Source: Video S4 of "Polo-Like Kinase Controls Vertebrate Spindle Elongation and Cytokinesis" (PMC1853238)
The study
The authors add small-molecule inhibitors of the kinase Plk1 (BTO-1 or BI-2536) to cultured vertebrate cells at anaphase onset, film the cells, and test what Plk1 does in the later stages of division. They use human HeLa cells and the more adherent kangaroo rat cell line PtK2.

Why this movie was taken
It is the untreated PtK2 control, for comparison with a BTO-1-treated PtK2 cell filmed separately. It is a single-panel, transmitted-light differential interference contrast (DIC) timelapse with no fluorescence shown; grey levels reflect optical relief, not a marker. The PtK2 line listed in the methods expresses GFP-tubulin, but that signal is not displayed here. Cells were kept at 37°C and imaged with a 100x objective. The file has 79 frames; the frame interval and scale are not stated, and no clock or scale bar is visible in the frames provided. The green line at the right edge is unexplained.

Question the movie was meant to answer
In an untreated PtK2 cell, how do the chromosomes and the cell outline change during mitosis, and in what order?

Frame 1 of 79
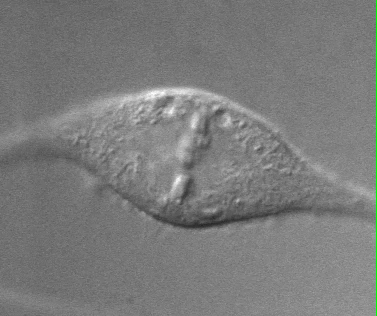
This PtK2 cell is in metaphase, with its chromosomes held at the spindle equator and no sign yet that sister chromatids have parted. The condensed chromosomes form a plate across the widest part of the cell, perpendicular to its long axis. The smooth zones on either side are probably the two half-spindles, whose dense microtubules exclude the granular organelles crowded around them. The spindle itself is inferred, since tubulin is not shown. The cell margin is still convex at the equator, with no furrow, and tapered extensions run out at both ends. PtK2 cells are known to stay fairly flat and attached through mitosis, which is why single chromosomes can be followed here.

In animal cells generally, kinetochore microtubules pull sister chromatids from opposite sides while cohesin holds them together. Once every kinetochore is attached, the checkpoint is satisfied, APC/C activates separase, cohesin is cut and anaphase begins. The anaphase spindle then directs RhoA activation at the equatorial cortex, where an actomyosin ring contracts. Plk1 acts at several of these steps and moves to the central spindle in anaphase, so the study asks what it does there. This untreated cell provides the normal order and coordination of chromosome separation and furrowing for comparison.

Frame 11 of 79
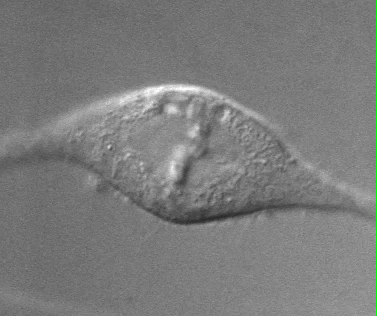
The cell is still in metaphase, and its plate is actively maintained: chromosomes shift back and forth along the spindle axis without their sisters parting. The middle of the plate first bowed toward one pole, the whole plate then drew into a nearly straight line, and now it is staggered again, with neighbouring segments displaced toward opposite poles. These excursions reverse and never produce two parallel chromosome sets, so they are not early anaphase. Some of the change in outline may come from chromosomes tilting out of the focal plane.

In PtK cells generally, a bi-oriented pair oscillates as microtubules shorten at the leading kinetochore and grow at the trailing one, with cohesin keeping the sisters joined. That is probably the motion here, which implies that most cohesin is still uncut. It cannot show whether the checkpoint is already satisfied.

The equatorial margin remains convex, with no furrow, consistent with a cortex that has not yet begun cytokinesis.

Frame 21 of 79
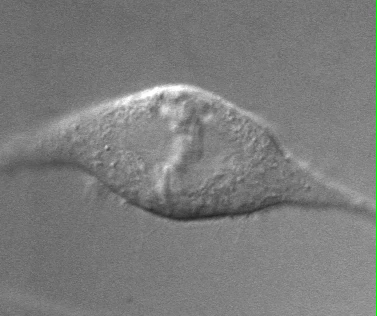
The cell remains in metaphase, and its bi-oriented chromosomes keep shifting along the spindle axis without lasting separation. The staggered plate first realigned, then bent again as its middle moved relative to its two ends. Near the lower margin, two parallel bands appeared side by side for several frames and then became indistinct. Because they stayed local and did not move steadily toward opposite poles, they are more likely neighbouring chromosomes or arms passing through focus than parted sisters. The plate's upper half now looks broader, but from this frame alone I cannot tell early sister separation from tilt.

Different parts of the plate move differently, which fits each chromosome being driven by its own kinetochore fibres, probably with cohesin still holding sisters together. Outer arms, which lack kinetochores, can also splay or swing at the plate's edges.

The equatorial margin is still convex and the smooth half-spindle zones persist, so cortical ingression has not begun.

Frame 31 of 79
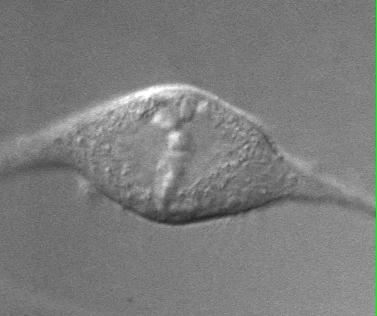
The cell is still holding its chromosomes in metaphase, and the broad upper half of the plate has now proved not to be the start of anaphase. It narrowed back into a single, nearly straight plate instead of resolving into two sets moving apart. Sister separation by separase is not normally reversible, so tilt or uneven oscillation explains the earlier broadening better. The whole spindle is also turning: its axis, shown by tubulin filmed at the same time in this cell (Video S6), swings by about five degrees over these frames, continuing a slow metaphase rotation that brings the plate upright.

The alignment did not last. Segments became offset again, and short projections briefly stuck out from the middle of the plate, probably chromosome arms swinging free of the kinetochore-held centre. The lower two-thirds is now compact, while the upper end looks looser, with rounded bodies on both sides. These could be splayed arms or vesicles at the spindle's edge, and DIC cannot distinguish them.

Granules still line the smooth half-spindle zones, where Video S6 confirms a bipolar spindle. The equatorial margin bulges outward with no furrow, so chromosome separation and cortical ingression both still lie ahead.

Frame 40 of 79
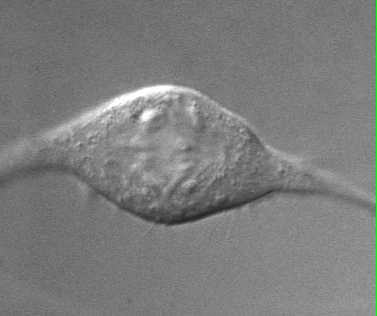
The cell has entered anaphase: its sister chromatids have parted into two sets moving toward opposite poles. After many frames of metaphase oscillation, the plate straightened once more, then split along its length around frames 36 to 37 into paired bodies across a narrow gap. Within a few frames the gap was wide and kept growing. Unlike the earlier excursions, this separation runs along most of the plate and does not reverse.

Such a sudden, nearly synchronous split is what separase cutting cohesin would produce, freeing sisters already under tension from opposing kinetochore fibres. Near the lower margin, a long arm slants back toward the equator, as expected when the kinetochore leads and the arm drags behind. Tubulin filmed at the same time in this cell (Video S6) shows kinetochore fibres shortening while the poles move apart by less than a tenth. This first separation is therefore mostly chromosome-to-pole movement (anaphase A), with spindle elongation just beginning.

The equatorial margin is still convex, so in this control cell chromatid separation begins before any visible furrowing. RhoA activation could already be under way there, but DIC would not show it.

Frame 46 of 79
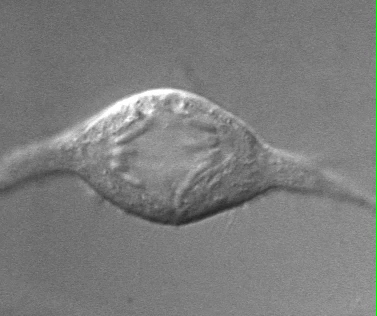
The cell is well into anaphase, and both chromatid sets keep moving poleward, roughly doubling their separation. Arms now trail toward the equator from clustered leading ends, as expected if kinetochores are pulled forward and the arms resist drag. One especially long arm still reaches nearly to the lower equatorial margin. The cell body has barely lengthened, yet the spindle inside it has: tubulin filmed at the same time in this cell (Video S6) shows the poles about a fifth farther apart than six frames earlier. Pole separation (anaphase B) and kinetochore-fibre shortening (anaphase A) now contribute about equally, as the two commonly run together in other cells (PMC5372008).

A broad, granule-free interzone has opened between the sets. Video S6 shows microtubules spanning it, probably being bundled into the central spindle, where Plk1 is known to concentrate in anaphase. Rounded bodies stayed near the upper equatorial cortex while the chromatids left, so they are more likely vesicles than arms.

The equatorial margin remains convex. Even with the sets widely parted, cortical ingression has not visibly begun.

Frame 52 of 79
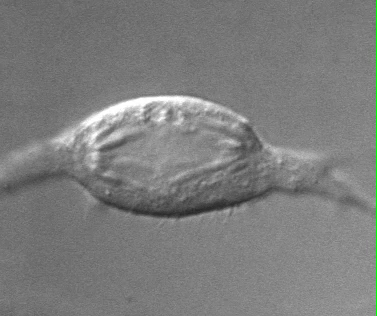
The cell is in late anaphase, and its outline now begins to change: the equator draws inward while the chromatid sets travel almost to the ends of the cell body. The body narrows by roughly a tenth at its middle and its shoulders fill out, turning a pointed spindle shape into a blunt ellipse. Thin fibres along the lower margin are probably retraction fibres left as the edge withdraws. Tubulin filmed at the same time in this cell (Video S6) shows the poles moving apart by almost a quarter over these frames, so most of the chromatids' travel now comes from spindle elongation. That elongation could reshape the cell this way, but so could early equatorial actomyosin contraction; there is still no indentation.

The last long arm lifts off the lower equatorial cortex and straightens behind its set, although its tip still lies at the division plane. The pointed margin where it ended flattens as it leaves, so the arm may have been propping or tethering the cortex there. Faint streaks spanning the interzone along the spindle axis match the interpolar microtubules seen in Video S6. The paired vesicles move closer together at the upper equator, perhaps carried by cortical flow.

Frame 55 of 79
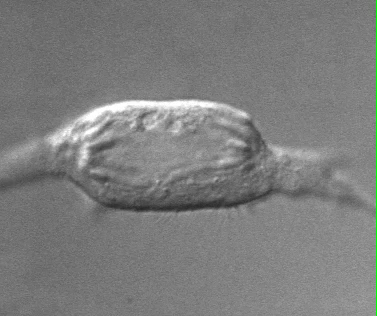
The cell is starting cytokinesis: its equatorial cortex is drawing inward on both sides. The convex margins flatten within three frames and the middle narrows by roughly another tenth, while the shoulders hold or fill out. By now the upper margin dips very slightly. Spindle elongation alone would not readily narrow just the middle, so equatorial actomyosin contraction, probably driven by RhoA, now explains the shape better, with cytoplasm displaced toward the poles. Fine fibres along the lower margin persist, probably marking where the retreating edge was attached.

The chromatid sets move about a tenth farther apart, again mostly with the poles, which continue to separate in this cell's tubulin (Video S6). Equatorial narrowing therefore overlaps the later part of spindle elongation, although most chromatid travel came before the margins flattened. The trailing arms look shorter and more gathered, perhaps from late-anaphase compaction or tilt.

The last long arm bends near its tip, and a strand continuous with it still reaches the lower equator, so the division plane is probably not yet clear of chromatin. The vesicles stop approaching each other, which weakens the suggestion that cortical flow was drawing them together.

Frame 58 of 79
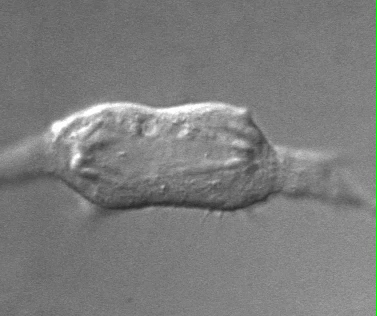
The cell now has a true cleavage furrow. The equatorial cortex bends inward on both sides, clearly at the upper margin first and then at the lower, and the middle narrows by about an eighth while the shoulders keep their width. Such local ingression, about midway between the chromatid sets, fits an actomyosin ring positioned by the anaphase spindle, probably through Plk1-dependent RhoA activation. Most retraction fibres vanish beneath the furrow but persist near one shoulder, suggesting that the equatorial edge is losing its attachments.

A small pointed projection and a rounded bump appear at the upper shoulders. They could be early polar blebs, pushed out where the cortex is softer as contraction raises pressure, or remnants of retracting edge.

The long arm's strand fades from the lower equator and leaves a straighter, shorter trail behind its set, so the division plane now appears clear, unless the arm has left focus. The sets separate only slightly more, so in this control furrow ingression follows most chromatid movement.

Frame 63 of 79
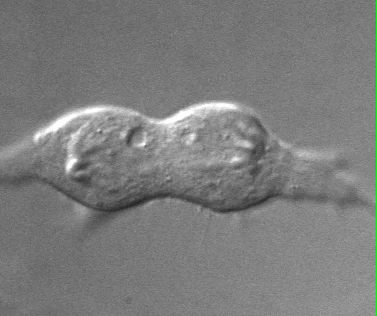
The actomyosin ring, inferred from the shape, is now pinching the cell into two lobes. The furrow deepens steadily and about equally on both sides, and the middle loses about a fifth of its width while the shoulders barely change. Constriction confined to the plane between the chromatid sets fits continued equatorial contraction, with displaced cytoplasm accommodated toward the poles; one lobe lengthens into its tapered extension.

The chromatid sets move only a little farther apart, and the spindle poles in this cell's tubulin (Video S6) have nearly stopped separating, so the ring now closes around a spindle that has almost finished elongating. The trailing arms shorten and gather, and the long arm's trail fades, so the furrow has no visible chromatin in its path. Granular cytoplasm now blurs the once-smooth interzone, perhaps pressed inward by the furrow.

The two vesicles separate, one into each future daughter, so the early cortical-flow idea no longer fits. The shoulder projections smooth out or slide outward without growing, which favours retracting edge over polar blebs.

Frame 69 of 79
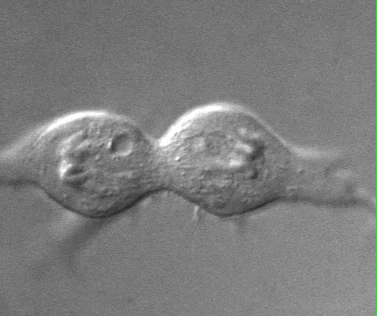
The contractile ring, still inferred from shape, has narrowed the furrow to a short, thick neck, removing about a third of its remaining width while the lobes stay as wide and become rounder. Most of the ingression comes from the upper margin, which sharpens into a cleft, while the lower margin remains a broader curve. Adhesion through the fibres still on that side may resist inward movement, though an uneven ring could do the same.

Faint streaks run along the spindle axis through the neck, more clearly than before. Tubulin filmed at the same time in this cell (Video S6) shows them to match central-spindle microtubules, now gathered into a compact set of bundles through the neck, the likely forerunner of the midbody.

The chromatid sets move only slightly farther apart and remain condensed, without a recognisable nucleus. No chromatin is visible in the neck. The large vesicle moves away from the furrow with its daughter.

An out-of-focus process beneath that daughter lengthens and appears to fork, perhaps as early respreading begins, although a changing focal plane could also reveal it.

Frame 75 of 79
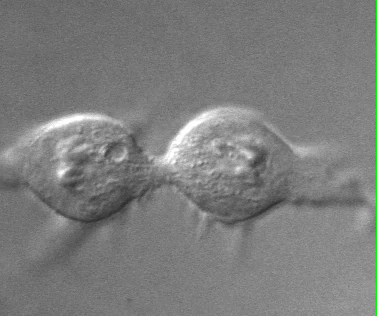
The contractile ring, still inferred from shape, closes the neck to about half its previous width, leaving the daughters joined by a narrow bridge. The upper margin again moves farther, but both sides now form steep clefts. Fine streaks still converge through the bridge, as expected if central-spindle microtubules are being compacted toward a midbody. Cytoplasm still looks continuous there, so abscission has not occurred.

The chromatid sets hold their spacing, so this late constriction proceeds without measurable further spindle elongation. Their finger-like arms become shorter and less distinct, especially in the daughter without the large vesicle. Early decondensation or telophase compaction could explain this, but so could a focal shift, and no nuclear outline is clear.

The other daughter's cortex beside the furrow becomes ragged, with short projections, while fibres beneath both daughters persist and some lengthen. Renewed protrusion is plausible, perhaps the start of respreading, although retracting edge could leave similar fibres. The earlier forked process loses its fork but remains, so it gives only weak support for respreading.

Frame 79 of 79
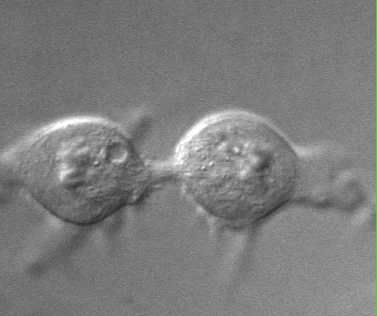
The daughters are now joined by a distinct intercellular bridge: the short pinch lengthens into a slender, nearly parallel-sided stalk and loses about another third of its width. Tubulin filmed at the same time in this cell (Video S6) shows the central spindle running through the stalk as one compact bundle, so the ring has closed down almost onto the microtubules. Closure slows toward the end, as expected if that bundle resists further compaction. The daughter without the large vesicle rounds up and shifts slightly away, so its movement may help stretch the bridge. No midbody is resolved in DIC, and the cells are still connected when the movie ends, so abscission is not seen.

Respreading now looks more likely. A blunt process beside the furrow grows clearer and longer, another extends beneath the rounder daughter, and that daughter's far extension becomes lobed, although focus may contribute.

Chromatin in the rounder daughter blurs further, while its sister keeps finger-like arms; neither shows a nuclear outline. In this control, then, chromatids separate first, the equator starts to narrow about halfway through their travel and furrows after most of it, and bridge formation follows before visible nuclear re-formation.

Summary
This PtK2 cell separates its chromatids first and then divides its cytoplasm between the two sets. Times are frame numbers, because the interval is unstated. Video S6 shows the same cell, frame for frame, with its GFP-tubulin, and supplies the spindle that DIC alone does not. From frame 1 to about frame 35, a bipolar spindle holds the chromosomes at the equator while parts of the plate shift back and forth and recover. The sisters part along most of the plate around frames 36–37, as expected when separase cuts cohesin. At first they move mainly by kinetochore-fibre shortening; from about frame 46 spindle elongation does most of the work. The spindle nearly doubles in length by the end, most of it by frame 55. The equatorial cortex starts to narrow at about frame 46, flattens by frame 55 and indents on both sides by frame 58, probably through RhoA-driven actomyosin contraction positioned by the spindle. The furrow splits the cell into two lobes by frame 63, and a narrow bridge, filled by bundled microtubules, joins the daughters by frame 75. That bridge becomes a slender stalk by frame 79, as the daughters extend processes. Abscission and nuclear re-formation are not seen.

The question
The movie answers clearly for the order of events in this one cell. Chromosomes oscillate in metaphase (frames 1–35), chromatids separate (frames 36–37 onward), and about half of their travel is complete while the equator keeps its full, convex outline (to about frame 46). The equator then narrows and flattens (frames 46–55) as the sets cover most of the remaining distance, furrows (frames 56–58), and constricts to a bridge (frames 63–79). Spindle elongation and equatorial narrowing therefore overlap substantially; only the true indentation follows most chromatid movement. The movie answers only partly for timing and mechanism: it gives no rates in minutes, does not show RhoA or Plk1, and ends before abscission. Plk1's role requires comparison with inhibited cells. In the BTO-1-treated cell (Video S5), chromatids part but the body forms no two lobes or bridge by the end of its movie.

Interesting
1. One long arm lay at the lower equator through frames 55–56. The upper margin was already dipping then, while the lower margin indented only as the arm left, by frame 58. Arm clearance might influence local furrowing, but coincidence is likelier. Confidence is low. Labelled chromatin in many cells would show whether arm position predicts which side furrows first.

2. The furrow deepened about equally on both sides to frame 63, then about three times farther from one margin than the other to frame 75, while fibres persisted along the slower side. Adhesion may resist ingression, or the ring may be uneven. The asymmetry is fairly certain; its cause is not. Imaging myosin and focal adhesions on patterned substrates could separate these.

3. The daughters look different at frame 79: one is rounder with blurred chromatin, while its sister keeps finger-like arms, and both extend processes before any nuclear outline appears. Respreading may not require nuclear re-formation, and the daughters may exit mitosis unevenly. I am moderately confident of the processes, but not of the asynchrony, because focus could explain it. Three-dimensional imaging of histone, lamin and membrane markers would test both.

